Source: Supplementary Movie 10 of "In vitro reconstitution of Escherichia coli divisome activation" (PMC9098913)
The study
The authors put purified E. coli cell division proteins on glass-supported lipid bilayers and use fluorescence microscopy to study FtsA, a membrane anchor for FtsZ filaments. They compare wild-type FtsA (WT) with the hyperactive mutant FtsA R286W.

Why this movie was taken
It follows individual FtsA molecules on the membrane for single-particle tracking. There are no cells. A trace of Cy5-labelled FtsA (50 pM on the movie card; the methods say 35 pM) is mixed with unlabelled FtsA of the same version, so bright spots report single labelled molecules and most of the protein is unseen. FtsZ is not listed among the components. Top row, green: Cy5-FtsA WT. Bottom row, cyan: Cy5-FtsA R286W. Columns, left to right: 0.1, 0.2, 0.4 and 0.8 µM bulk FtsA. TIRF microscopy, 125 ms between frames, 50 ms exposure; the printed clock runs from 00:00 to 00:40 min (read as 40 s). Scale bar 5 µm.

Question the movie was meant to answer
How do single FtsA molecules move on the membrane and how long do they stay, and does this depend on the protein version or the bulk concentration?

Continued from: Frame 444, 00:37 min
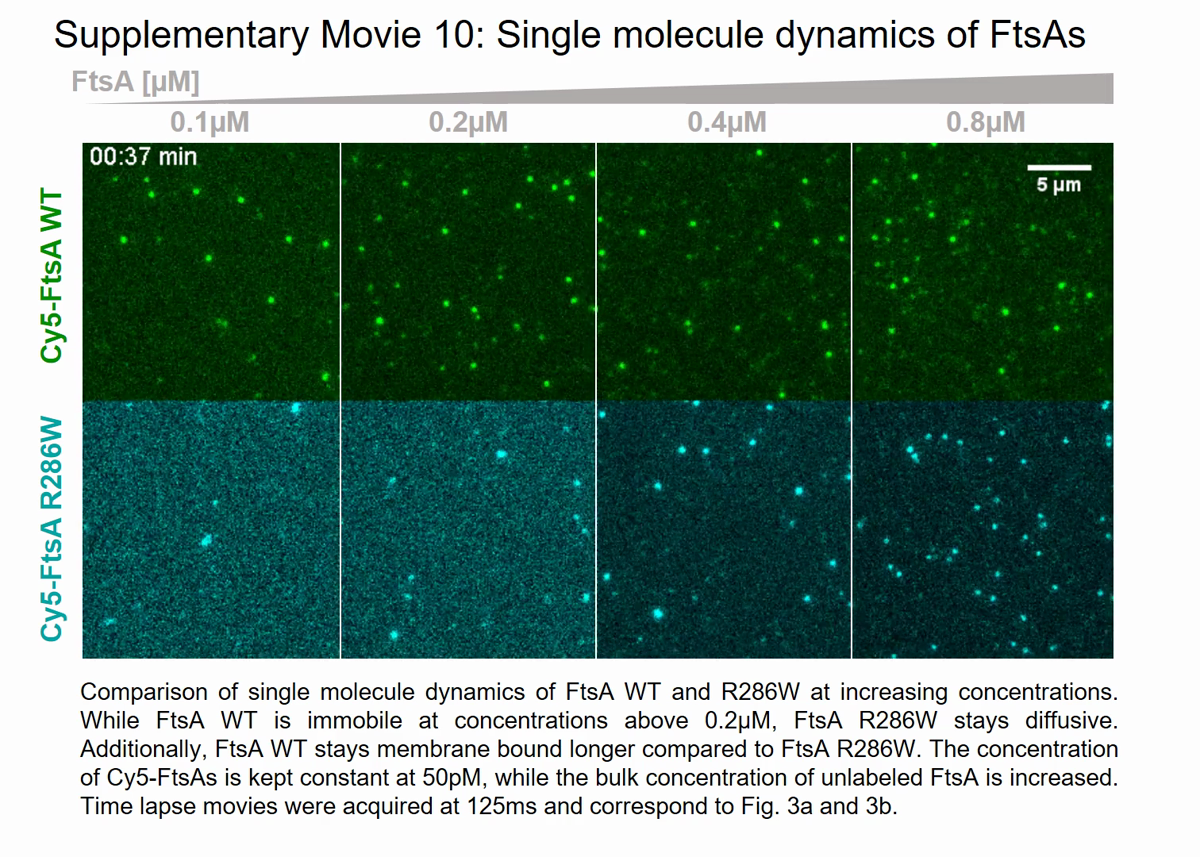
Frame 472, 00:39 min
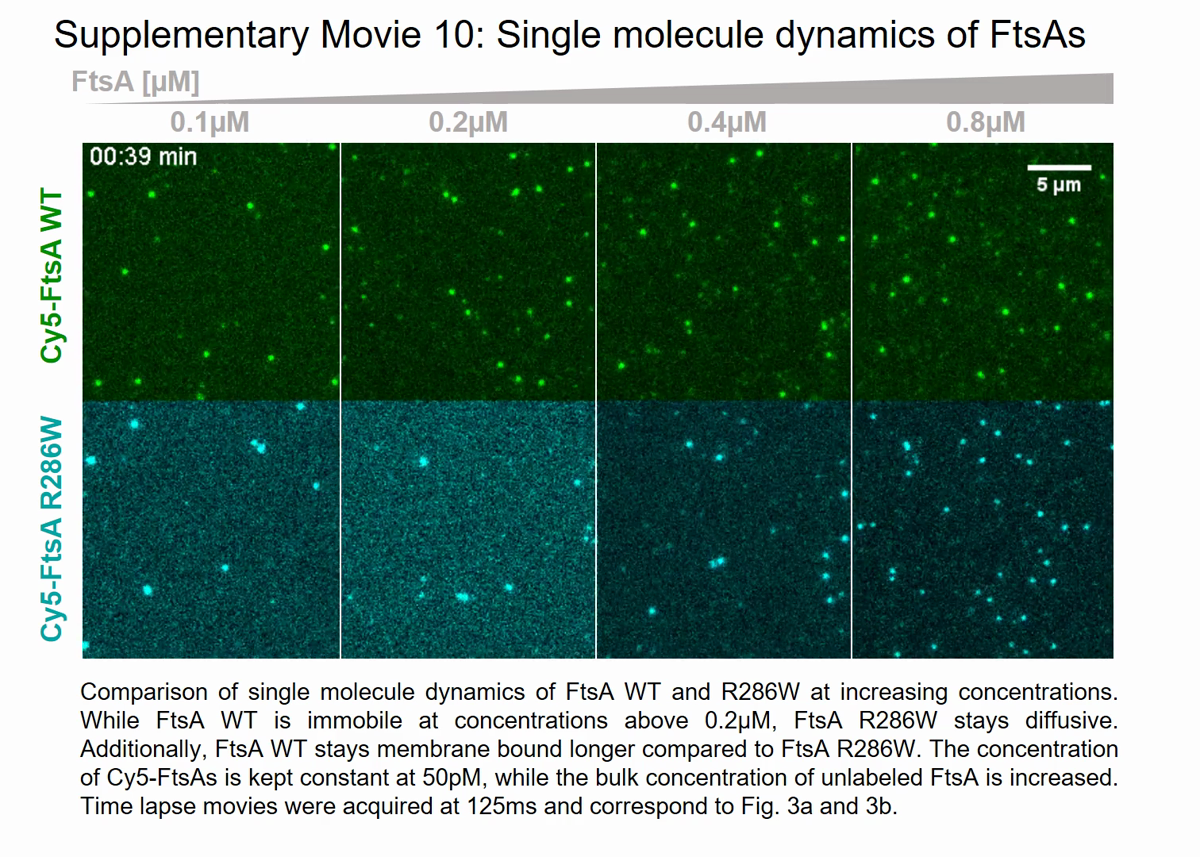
FtsA WT ends the movie held more firmly the more unlabelled partners surround it, with the sharpest step between 0.2 and 0.4 µM. At 0.4 µM most molecules keep their sites over these two seconds or so, with about three lost and three gained; at 0.8 µM most also hold. At 0.2 µM two neighbours creep by about a micron or less and a close pair parts to roughly 1.5 µm, as separate small assemblies would. At 0.1 µM one molecule barely moves, while a long-occupied site flickers from bright to dim and back from exposure to exposure before ending dim, more like blinking or rapid rebinding than a lasting loss.

R286W at 0.1 µM climbs from one or two bright molecules to about eight, so binding remains vigorous and bleaching has not exhausted the tracer. At 0.2 µM a faint pair pauses for about a second, then shifts. At 0.4 µM nearly all rearrange without depletion, and at 0.8 µM about half of the sites stay occupied. The mutant probably makes shorter-lived contacts, so crowding slows it without fixing it.

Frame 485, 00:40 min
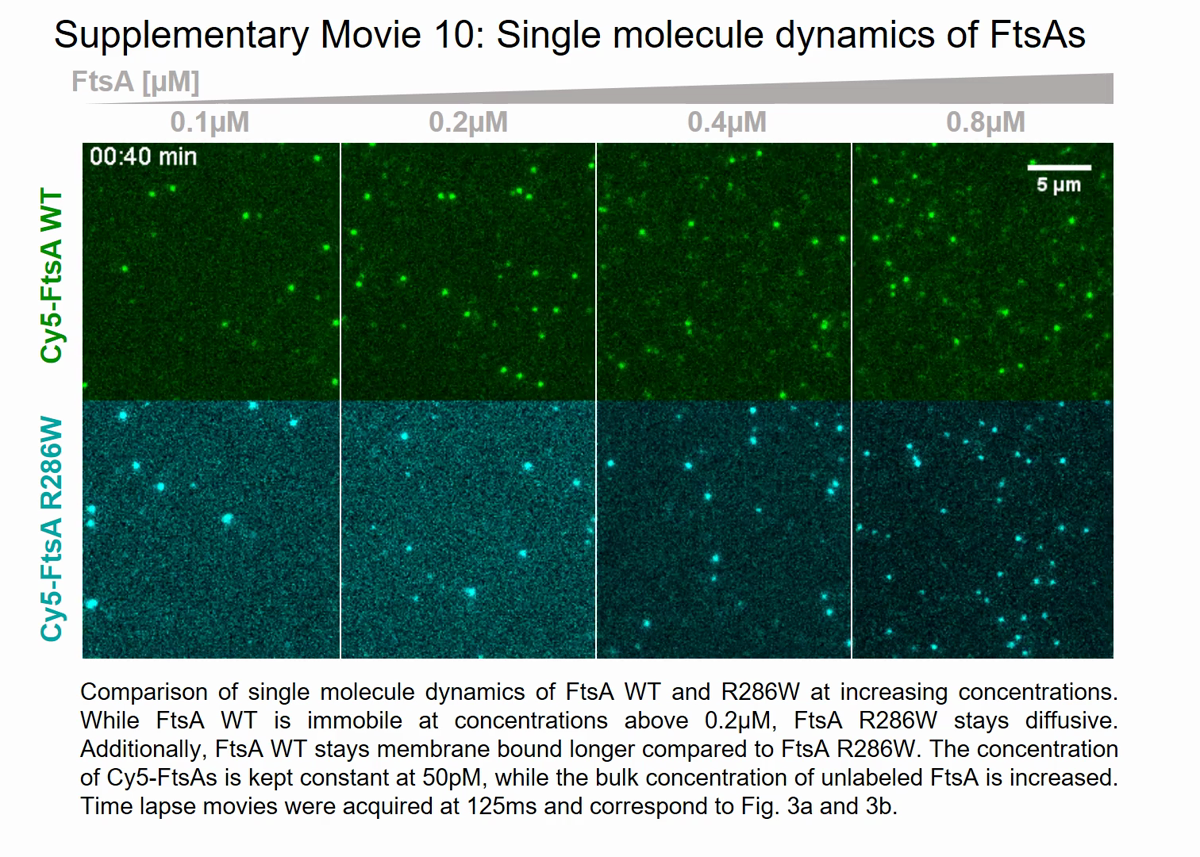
FtsA R286W closes with another rapid swing. At 0.1 µM its bright molecules fall from about eight to three within a second, then recover to about nine. At 0.2 µM they all but vanish, then return to about five or more. Lateral movement alone could not empty and refill a field about 20 µm wide this quickly, so binding from solution probably dominates, and the recovery argues against lasting bleaching. One faint molecule at 0.2 µM holds its site for about a second amid this exchange, consistent with a small, slow assembly. At 0.4 µM most mutant molecules rearrange, while at 0.8 µM about three quarters hold over this second or so.

FtsA WT at 0.1 µM is more retained than wholesale replacement would suggest: three molecules hold throughout and a fourth drifts under a micron, although others disappear. At 0.2 µM several creep slightly and a close pair stays together. At 0.4 and 0.8 µM most remain fixed, with a few losses and arrivals. Across the movie, unlabelled partners seem to anchor WT firmly but only slow R286W, probably because the mutant's contacts are weaker or shorter-lived.

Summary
FtsA grips lipid through a weak amphipathic helix, so each molecule's hold should depend on how many unlabelled neighbours share its assembly. At 00:00 WT tracer was already dense at 0.4 and 0.8 µM, while R286W was crowded only at 0.8 µM and its 0.4 µM population halved within two exposures. WT then behaved in two ways: at 0.1–0.2 µM most molecules drifted and exchanged, though one at 0.1 µM held its site until 00:35; at 0.4–0.8 µM most stayed fixed, about two and nine of them for the whole movie. R286W at 0.1–0.4 µM rearranged throughout, its low-concentration numbers repeatedly falling and recovering. At 0.8 µM three quarters or more of the mutant molecules could hold for about a second, but only a quarter to a half or so for 3–5 seconds. WT thinned by about half or more at 0.2–0.8 µM, mostly before about 00:15–00:25, then levelled off; WT at 0.1 µM barely thinned.

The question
The movie answers mobility fairly clearly and residence time only partly. Trackable WT molecules at 0.2 µM spread by about 0.24 µm² (mean squared displacement) in a second, but at 0.4 and 0.8 µM by under 0.01 µm², no more than position error: a switch rather than a gentle slope. R286W stays mobile; bright molecules at 0.1–0.4 µM move about 0.3 µm per exposure, and one at 0.2 µM can be followed for nearly 3 µm. At 0.8 µM R286W creeps by about 0.05 µm² in a second, slowed but not fixed. WT also stays longer: at 0.1 µM most bright mutant molecules are seen in a single exposure, while some WT last many seconds. Concentration therefore matters for both. True dwell times remain uncertain because of bleaching, blinking, site reuse and large mutant jumps, and because 487 frames at 125 ms would last 61 s, not the printed 40 s, so rates could be off by half. A bleaching control would help. Weaker self-association of R286W in other assays (PMC11323482) fits, but this movie does not see the assemblies.

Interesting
First, tracer density rises steeply between 0.1 and 0.4 µM for WT, but mainly between 0.4 and 0.8 µM for R286W. Because tracer is constant, this suggests cooperative membrane binding with a higher threshold in the mutant. My confidence is moderate, with one field per condition. Replicate titrations measuring total bound protein would test it.

Second, the populations that hold longest thin and then level off, as WT at 0.2–0.8 µM and R286W at 0.8 µM do, whereas fast-exchanging R286W at 0.1–0.4 µM stays level after its initial drop. Bleaching of slow residents, with renewal by exchange, would explain this. My confidence is low to moderate. Varying laser power, or adding dark intervals, would separate bleaching from unbinding.

Third, faint R286W molecules at 0.2 µM linger and creep while bright ones dart and vanish, perhaps in small assemblies. Similar faint, slowly drifting spots occur with WT at 0.1 µM, so they may instead be dim dyes or contaminants; my confidence is low. Two-colour tracer tests for co-movement and an FtsA-free bilayer would distinguish these.

